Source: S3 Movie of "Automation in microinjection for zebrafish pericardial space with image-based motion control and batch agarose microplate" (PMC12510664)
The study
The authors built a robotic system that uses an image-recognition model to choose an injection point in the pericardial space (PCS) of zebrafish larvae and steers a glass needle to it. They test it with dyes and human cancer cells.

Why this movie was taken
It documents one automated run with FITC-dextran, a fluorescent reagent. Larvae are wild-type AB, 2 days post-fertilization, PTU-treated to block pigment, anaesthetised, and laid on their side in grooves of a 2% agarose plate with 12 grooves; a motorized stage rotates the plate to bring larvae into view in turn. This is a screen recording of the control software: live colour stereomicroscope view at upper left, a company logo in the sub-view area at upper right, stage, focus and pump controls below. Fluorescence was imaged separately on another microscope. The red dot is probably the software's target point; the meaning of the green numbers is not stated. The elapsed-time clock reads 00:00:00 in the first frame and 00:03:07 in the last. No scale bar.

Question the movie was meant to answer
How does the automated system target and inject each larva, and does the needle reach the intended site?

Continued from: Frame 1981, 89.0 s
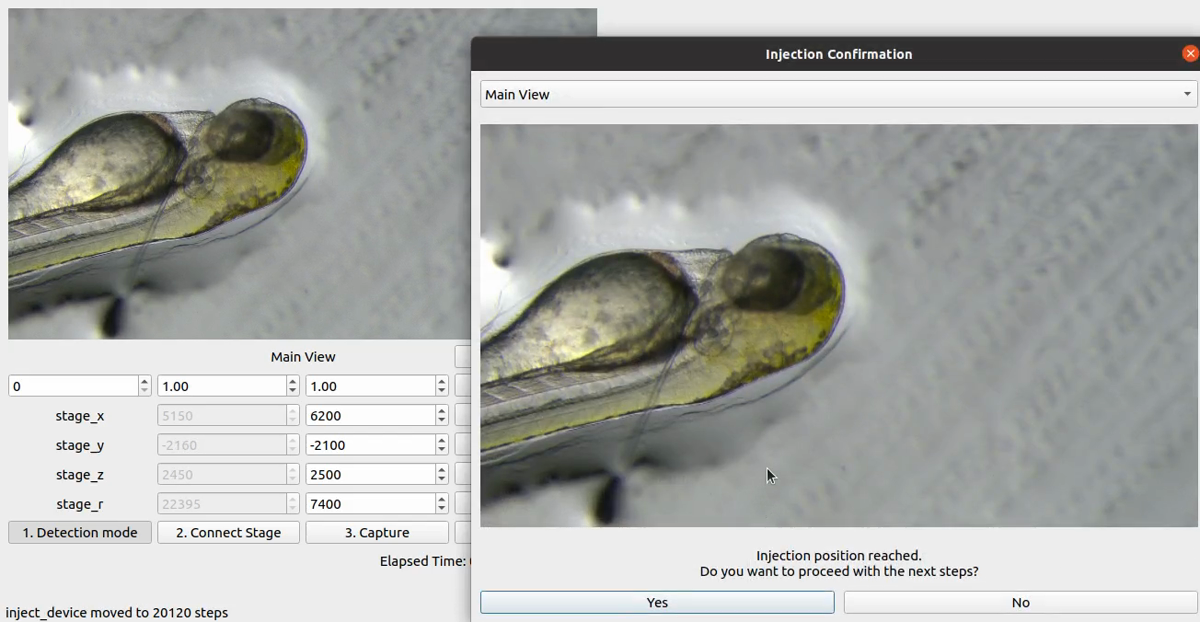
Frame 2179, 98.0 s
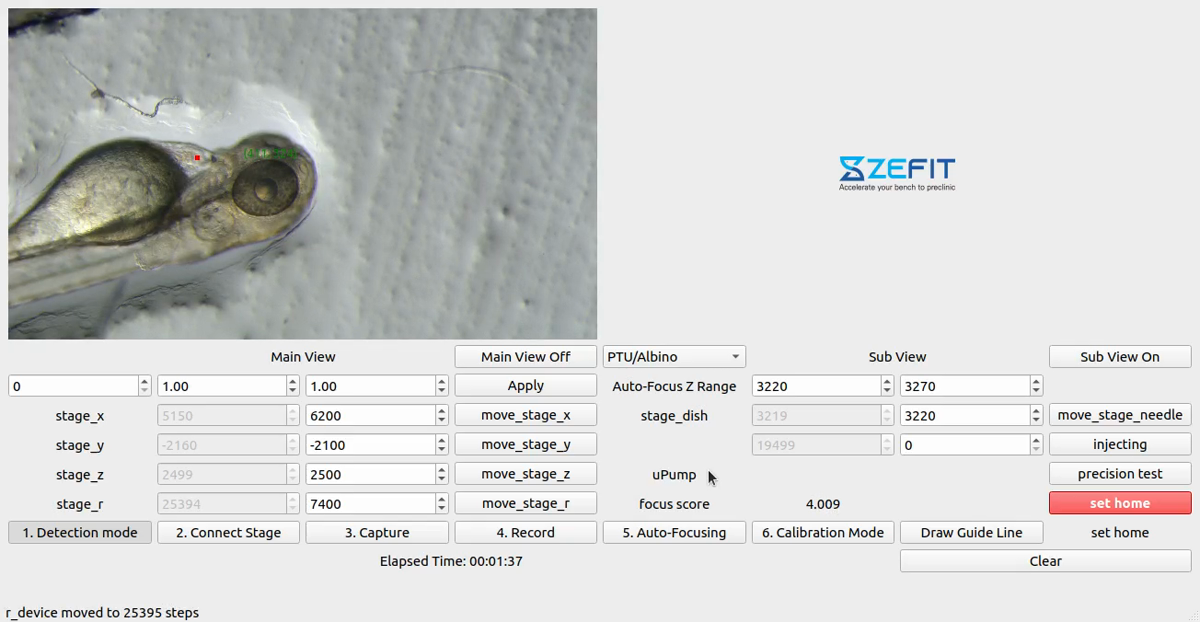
The sixth larva's pericardial space opens up after the needle's load comes off, with almost no roll. As the injection axis backs off from 20120 to 20028, the wall, nearly straight under load, dips beside the eye within about 1.5 s, probably by passive recoil. Then, while the needle rests, the clear depth beneath the wall grows by about a third (about 91 to 93.5 s). The space stays larger than before the needle after full retraction, with the heart standing out inside it. With the fifth larva, this makes fluid delivery probable, though slow elastic recovery of yolk and head cannot be excluded.

The reddish band along the yolk's ventral front darkens but does not spread. Raised pressure around the heart may be backing blood up at its venous inlet; that is a guess. The heart keeps changing shape between frames, so it is beating, and no yolk leak is evident.

A seventh larva arrives with the injection axis withdrawn to 19499. Its wall already dips beside the eye and its second eye shows slightly, so the notch is probably a resting contour. The target dot lies in its pericardial region. Its paler head probably reflects variation in xanthophore pigment.

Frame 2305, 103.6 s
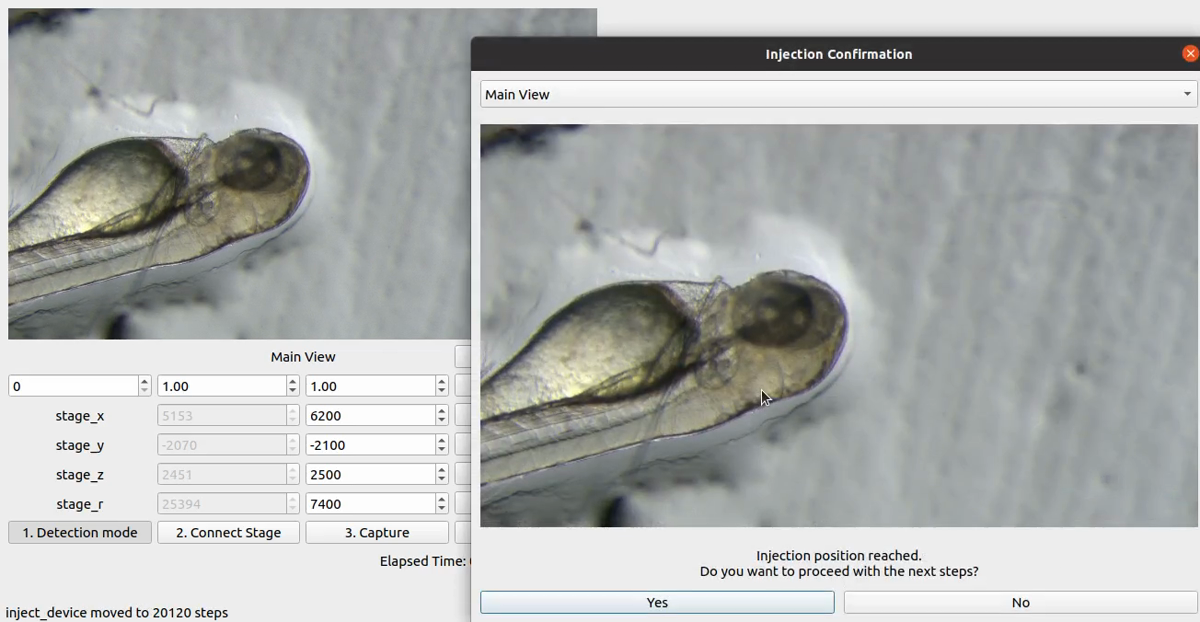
The needle passes across the seventh larva's pericardial space and appears to reach its far wall. As the injection axis drives from 19999 to 20120 in under a second, a narrow tapering pair of lines continues the shaft past the yolk, crosses the cavity and projects a short way beyond the ventral wall beside the eye. That is probably the tip tenting or piercing the thin wall, since it lies in line with the shaft; a top view cannot tell which, nor fix its depth.

The larva takes this advance with little roll: the ear vesicle stays in view and the eyes stay largely overlapped. With the sixth larva, this weakens the idea that a long advance must turn the animal; a needle that slips through the tissue would pass less of its push to the body. The front of the yolk looks dark and angular where the shaft crosses it, partly from local pressure and partly from refocusing beforehand.

"Injection position reached" again reports the machine's position. No swelling, spreading blood or yolk leak is evident yet.

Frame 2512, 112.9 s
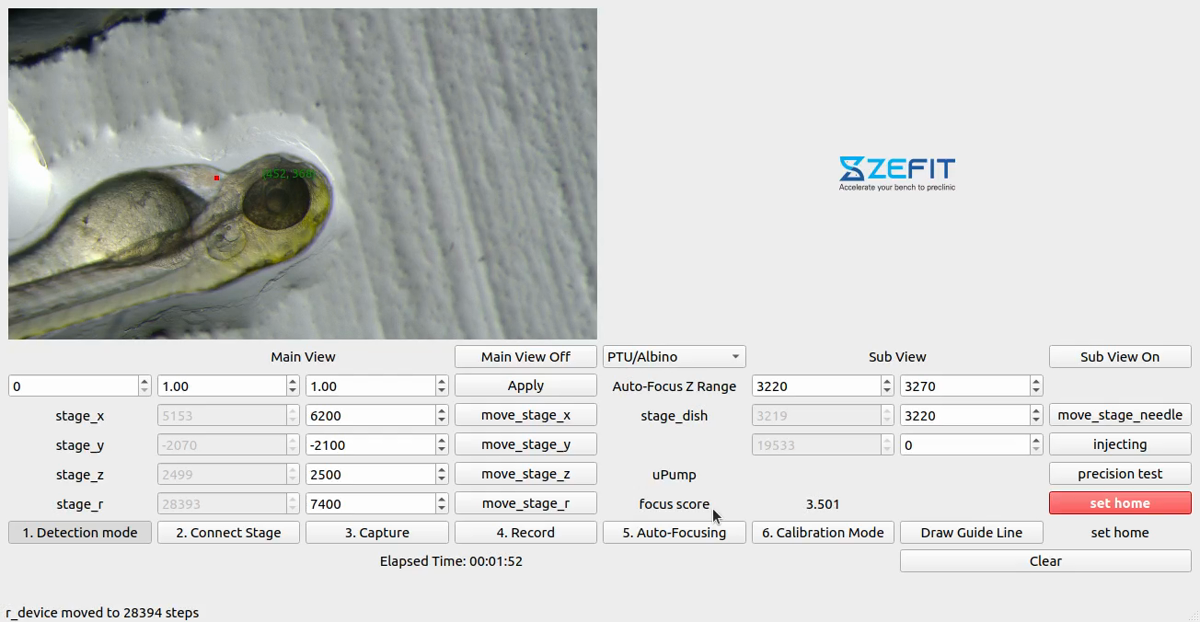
The seventh larva's needle is drawn back from the far wall into the cavity, and the pericardial space then enlarges. As the injection axis backs off from 20120 to 20030, the point projecting beyond the ventral wall withdraws within about 1.5 s; the shaft's lines still end in the cavity at 20000 and vanish on full retraction. So the overshoot and pull-back probably place the tip inside the space. The front of the yolk rounds out and the ear vesicle clears as load eases, which suits elastic recoil.

While the axis rests at 20000 (about 106.4 to 108.3 s), the clear depth beneath the wall grows by roughly a quarter, and the cavity still looks larger than before the needle once it leaves. Injected fluid is the likelier cause, though slow recoil could add to it. Blood darkens along the yolk front, probably at the venous inlet, without spreading, while the cavity still flickers with the heartbeat. No leak appears.

An eighth larva arrives with the target dot just inside its pericardial wall. Its wall already dips beside the eye before any load, further support for the notch as a resting contour.

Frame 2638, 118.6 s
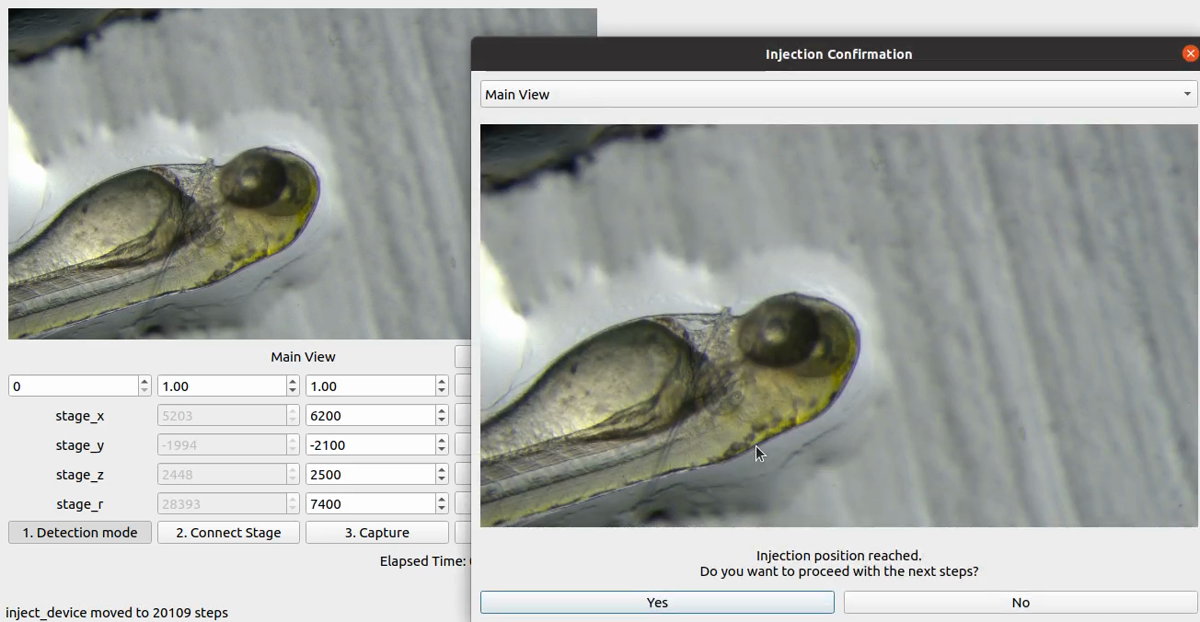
The eighth larva rolls under the needle, and the tip probably reaches its far pericardial wall as well. It still lies in side view after refocusing, with the injection axis at 20002. Within about a second, as the axis drives to about 20120 or slightly beyond, the hidden eye has partly emerged, the ear vesicle is hard to distinguish and dark creases cut across the front of the yolk. Because focus settled before this advance, mechanical load explains the change better than optics. The sixth and seventh larvae barely turned at the same travel, so groove fit and the needle's line of force probably matter more.

The pericardial wall, which dipped smoothly beside the eye, now runs nearly straight from the yolk to a small nub there. The nub lies where the seventh larva's needle point projected, so it is probably the tip tenting or piercing the wall from inside; a buckled fold is the less likely reading, because no shaft can be followed clearly up to it. No swelling, spreading blood or yolk leak is evident, and depth remains unproven.

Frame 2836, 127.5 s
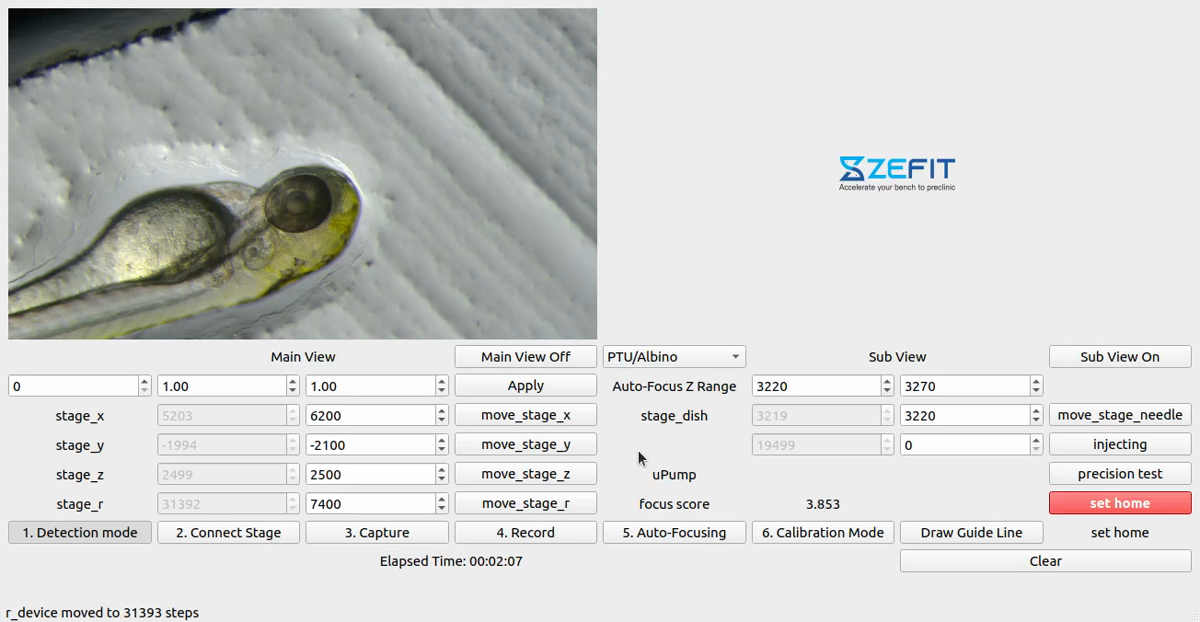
The eighth larva is released in stages: the nub on its wall withdraws first, then its body rolls back, and then its pericardial space enlarges. By the time the injection axis has backed off to 20038, the nub beside the eye has gone, yet the second eye still shows and the front of the yolk stays creased. By 19985 that eye is largely hidden again and the yolk front is rounder. A withdrawing tip explains the early change best; the later roll-back is probably elastic recoil as skin and groove contact let go.

The axis then rests at 19985 (about 121 to 123 s). Over those 2 s the wall rises slightly and the clear depth beneath it grows by roughly a fifth; the space stays larger after full retraction. As in larvae five to seven, this is probably injected fluid, with slow recoil as the alternative. Blood forms a band along the ventral front of the yolk without spreading, the cavity flickers with the heartbeat, and no yolk leak appears.

A ninth larva arrives in near-true side view. Its wall already dips beside the eye, and its yellow head, present before any injection, again suits xanthophore pigment.

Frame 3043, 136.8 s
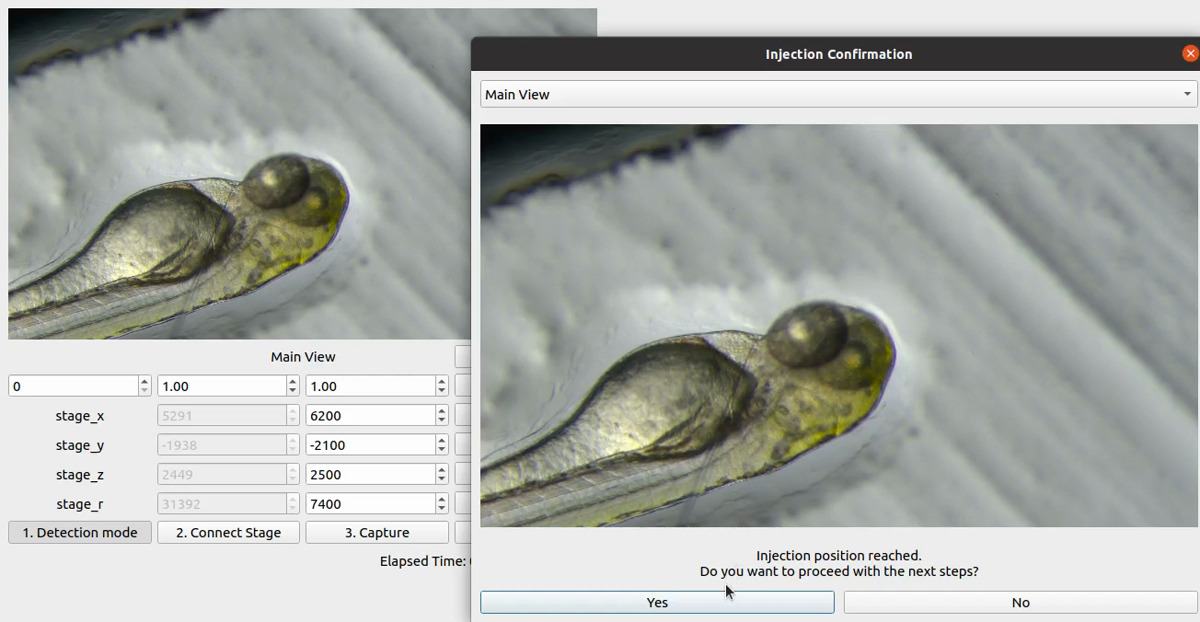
The ninth larva rolls under the needle, and its thin pericardial wall begins to relax before its body turns back. The second eye already starts to show as the needle is brought down, with the injection axis still at 19999. The turn is greatest at 20120, after the axis has passed 20130: the second eye stands out beside the first, the ear vesicle is no longer distinct and creases run along the front and dorsal edge of the yolk. Downward pressure probably begins the roll and the forward push completes it.

With back-off to 20051, the wall changes from nearly straight to a gentle slope down to the eye, while the roll and yolk creases persist. Tension in the wall probably falls first, while groove contact or remaining needle load holds the body. A faint line crosses the head side of the cavity during the pause, probably the shaft.

The cavity flickers while the head is still, so the heart is beating. The reddish patch at the yolk's ventral front, probably venous blood, stays confined. No swelling or yolk leak is evident, and entry is unproven.

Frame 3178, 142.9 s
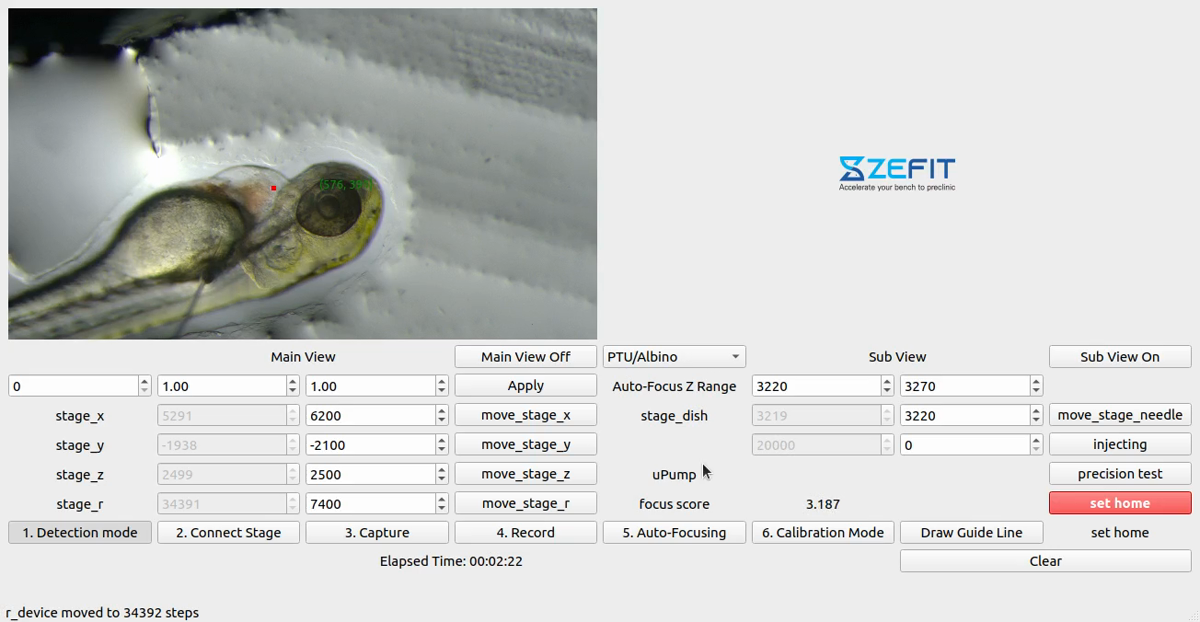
The ninth larva stays rolled after the needle leaves, more like the second larva than the eighth. Its second eye still shows beside the first once the injection axis has retracted to about 19500 and the plate starts to turn. Its groove or the wet agarose probably holds it, so needle load is not needed to maintain the roll. The yolk outline remains continuous and the pericardial wall does not swell, leaving delivery unproven.

A tenth larva arrives in near-true side view, with one eye hiding the other and the ear vesicle clear behind it. Its pericardial wall already forms a rounded dome before the needle appears, perhaps because this cavity holds more fluid, from natural variation or mild oedema. A dome can therefore be a resting contour, which favours elastic recoil over added fluid in larvae two and three. Reddish tissue inside the cavity is probably the blood-filled heart or its inflow, and the target dot lies on its head side, in clearer space. The needle then reaches the back with the axis at 20000, without evident deformation.

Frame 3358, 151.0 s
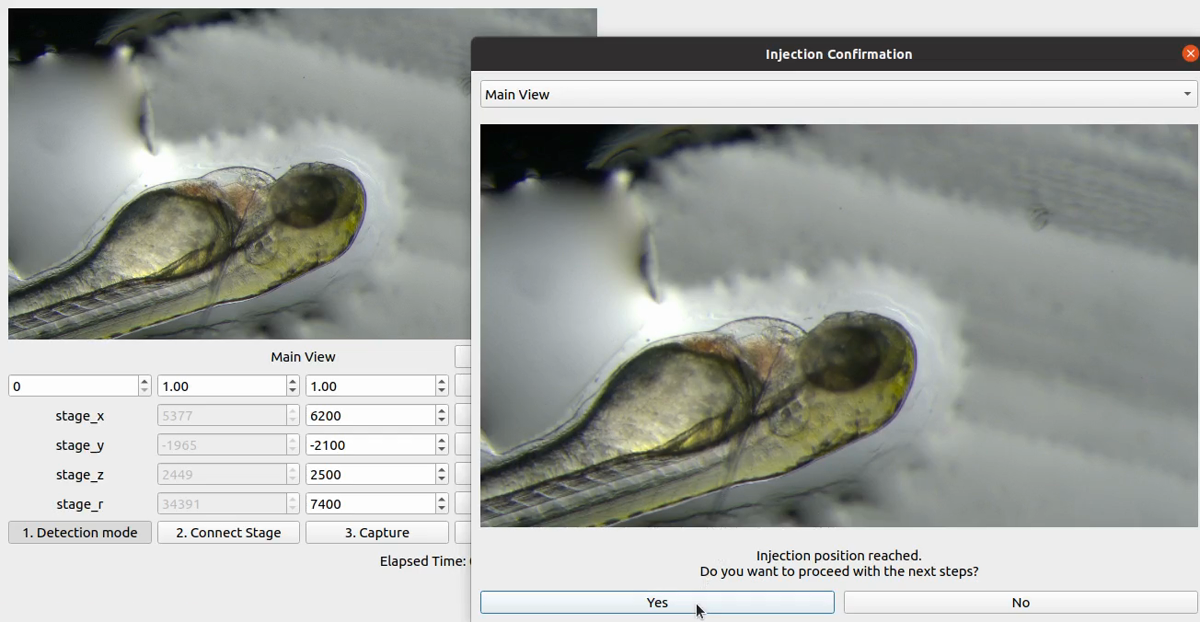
The tenth larva turns only for an instant, and the needle's line then crosses its pericardial space. As the injection axis drives from 20000 past 20130, the second eye starts to show (about 147.3 s); 0.3 s later, with the axis ordered back only to 20120, one eye covers the other again. So abrupt a release with so little retreat could mark the needle slipping through skin or tissue, but elastic rebound is also possible. The ear vesicle stays visible throughout, and the front of the yolk looks pinched where the shaft crosses.

From that moment a thin straight line continues past the yolk into the domed pericardial region, across the reddish tissue. It is probably the needle, as in the seventh larva, although a tip above or below the cavity would look similar. The reddish tissue lies in two patches, probably venous inflow on the yolk and blood in the heart. The cavity still changes between frames, which suits a beating heart, and no blood spreads.

With back-off to 20068 the wall keeps its dome. That contour predates the load, so it is no evidence of added fluid; no yolk leak is evident, and delivery remains unproven.

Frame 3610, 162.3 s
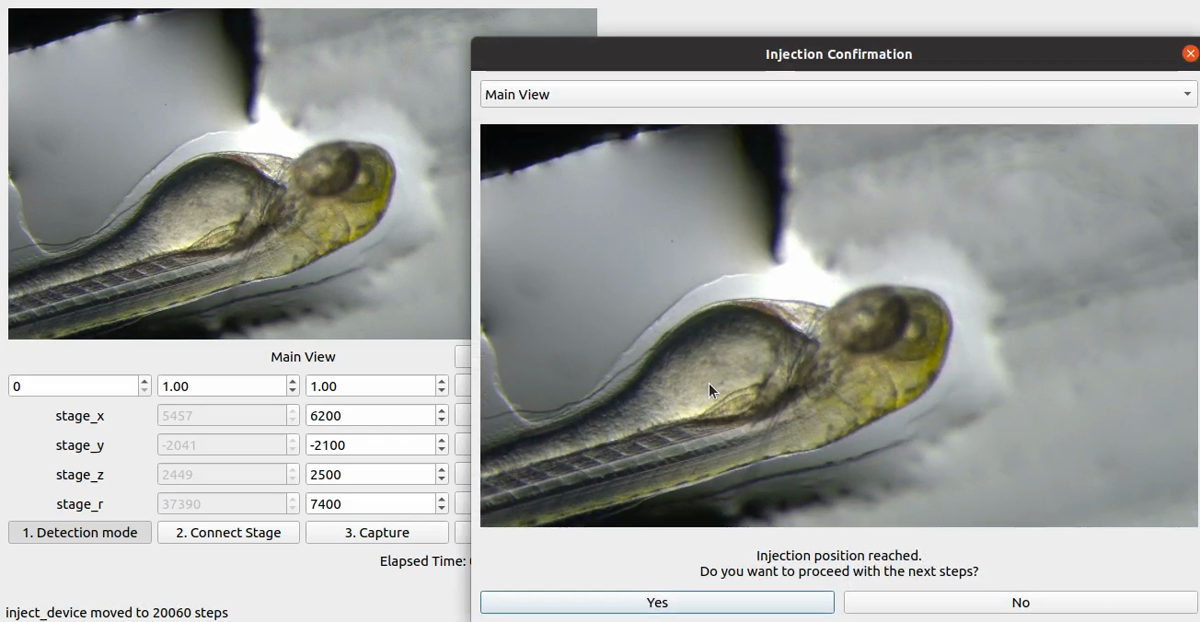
The eleventh larva rolls under the needle and stays turned through most of the back-off. With the injection axis at 19999 it lies in side view with one eye hiding the other and the ear vesicle behind it. The axis then drives to about 20140 (161.2 s): the second eye emerges, the ear vesicle is no longer distinct and dark creases gather at the front of the yolk. By 162.3 s the axis has stepped back to 20060 and the roll has barely eased. The tenth larva was briefly turned and released at a similar travel, further evidence that groove support and the needle's line of force matter more than travel.

The pericardial wall slopes almost straight from yolk to eye, probably stretched as the head turns. A thin reddish streak beneath it is probably blood in the venous inflow or heart, flattened or seen edge-on. No spreading blood, swelling or yolk leak is evident, and entry is unproven.

The tenth larva kept its domed wall and reddish tissue after withdrawal to 19499, but the line across its cavity vanished with the needle, so that line was very probably the shaft.

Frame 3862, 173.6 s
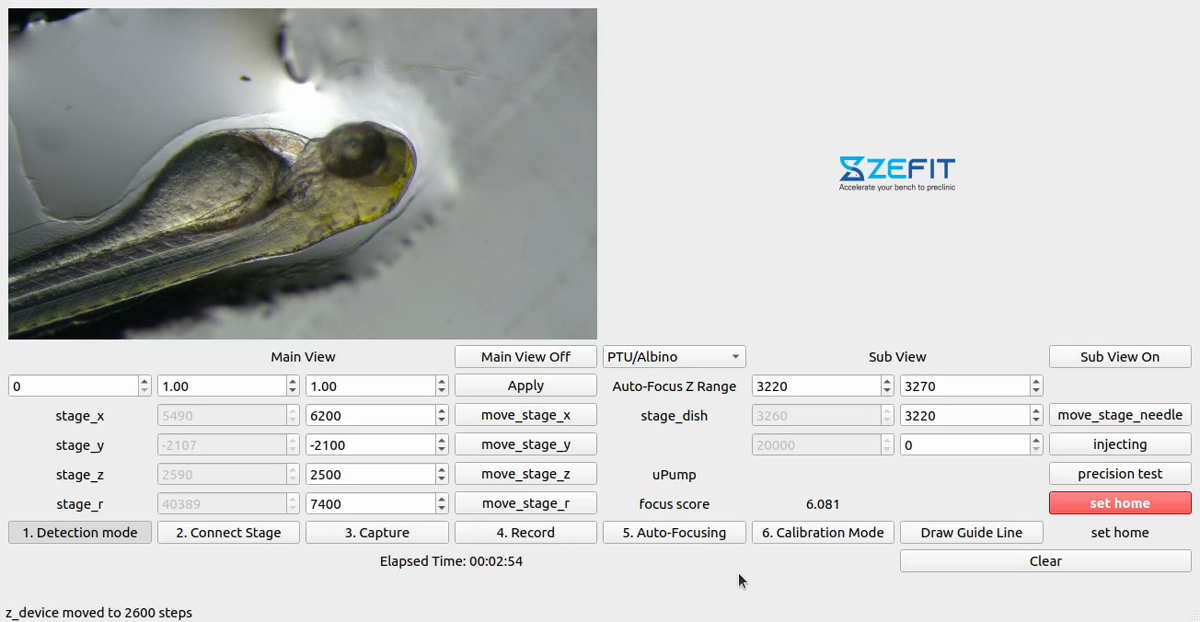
The eleventh larva rolls back late, mostly once the needle leaves. Through the small back-off from 20060 to 20041 its second eye still shows and the yolk front stays creased; as the axis drops to 19500 the eyes slide back together, and by the time it leaves, refocused, it is near side view with the ear vesicle in sight. Needle load therefore probably held most of the turn.

While the needle rests, faint lines run from the yolk front into the cavity, probably the shaft, and the clear space beneath the wall deepens somewhat. It stays slightly larger after withdrawal, which weakly suggests added fluid. Blood that reddened mid-cavity before the needle now lies as a streak along the yolk front, probably the venous inlet, without spreading. The cavity still flickers with the heartbeat, and no yolk leak appears.

The twelfth larva, probably the last of the twelve grooves, arrives in side view with the target dot in its pericardial region and reddish tissue, probably heart or inflow, beneath the wall. With the axis only at 20000, refocusing alone brings out a dark, angular yolk front, so that look by itself is weak evidence of compression. The wall dips beside the eye, again a probable resting contour.

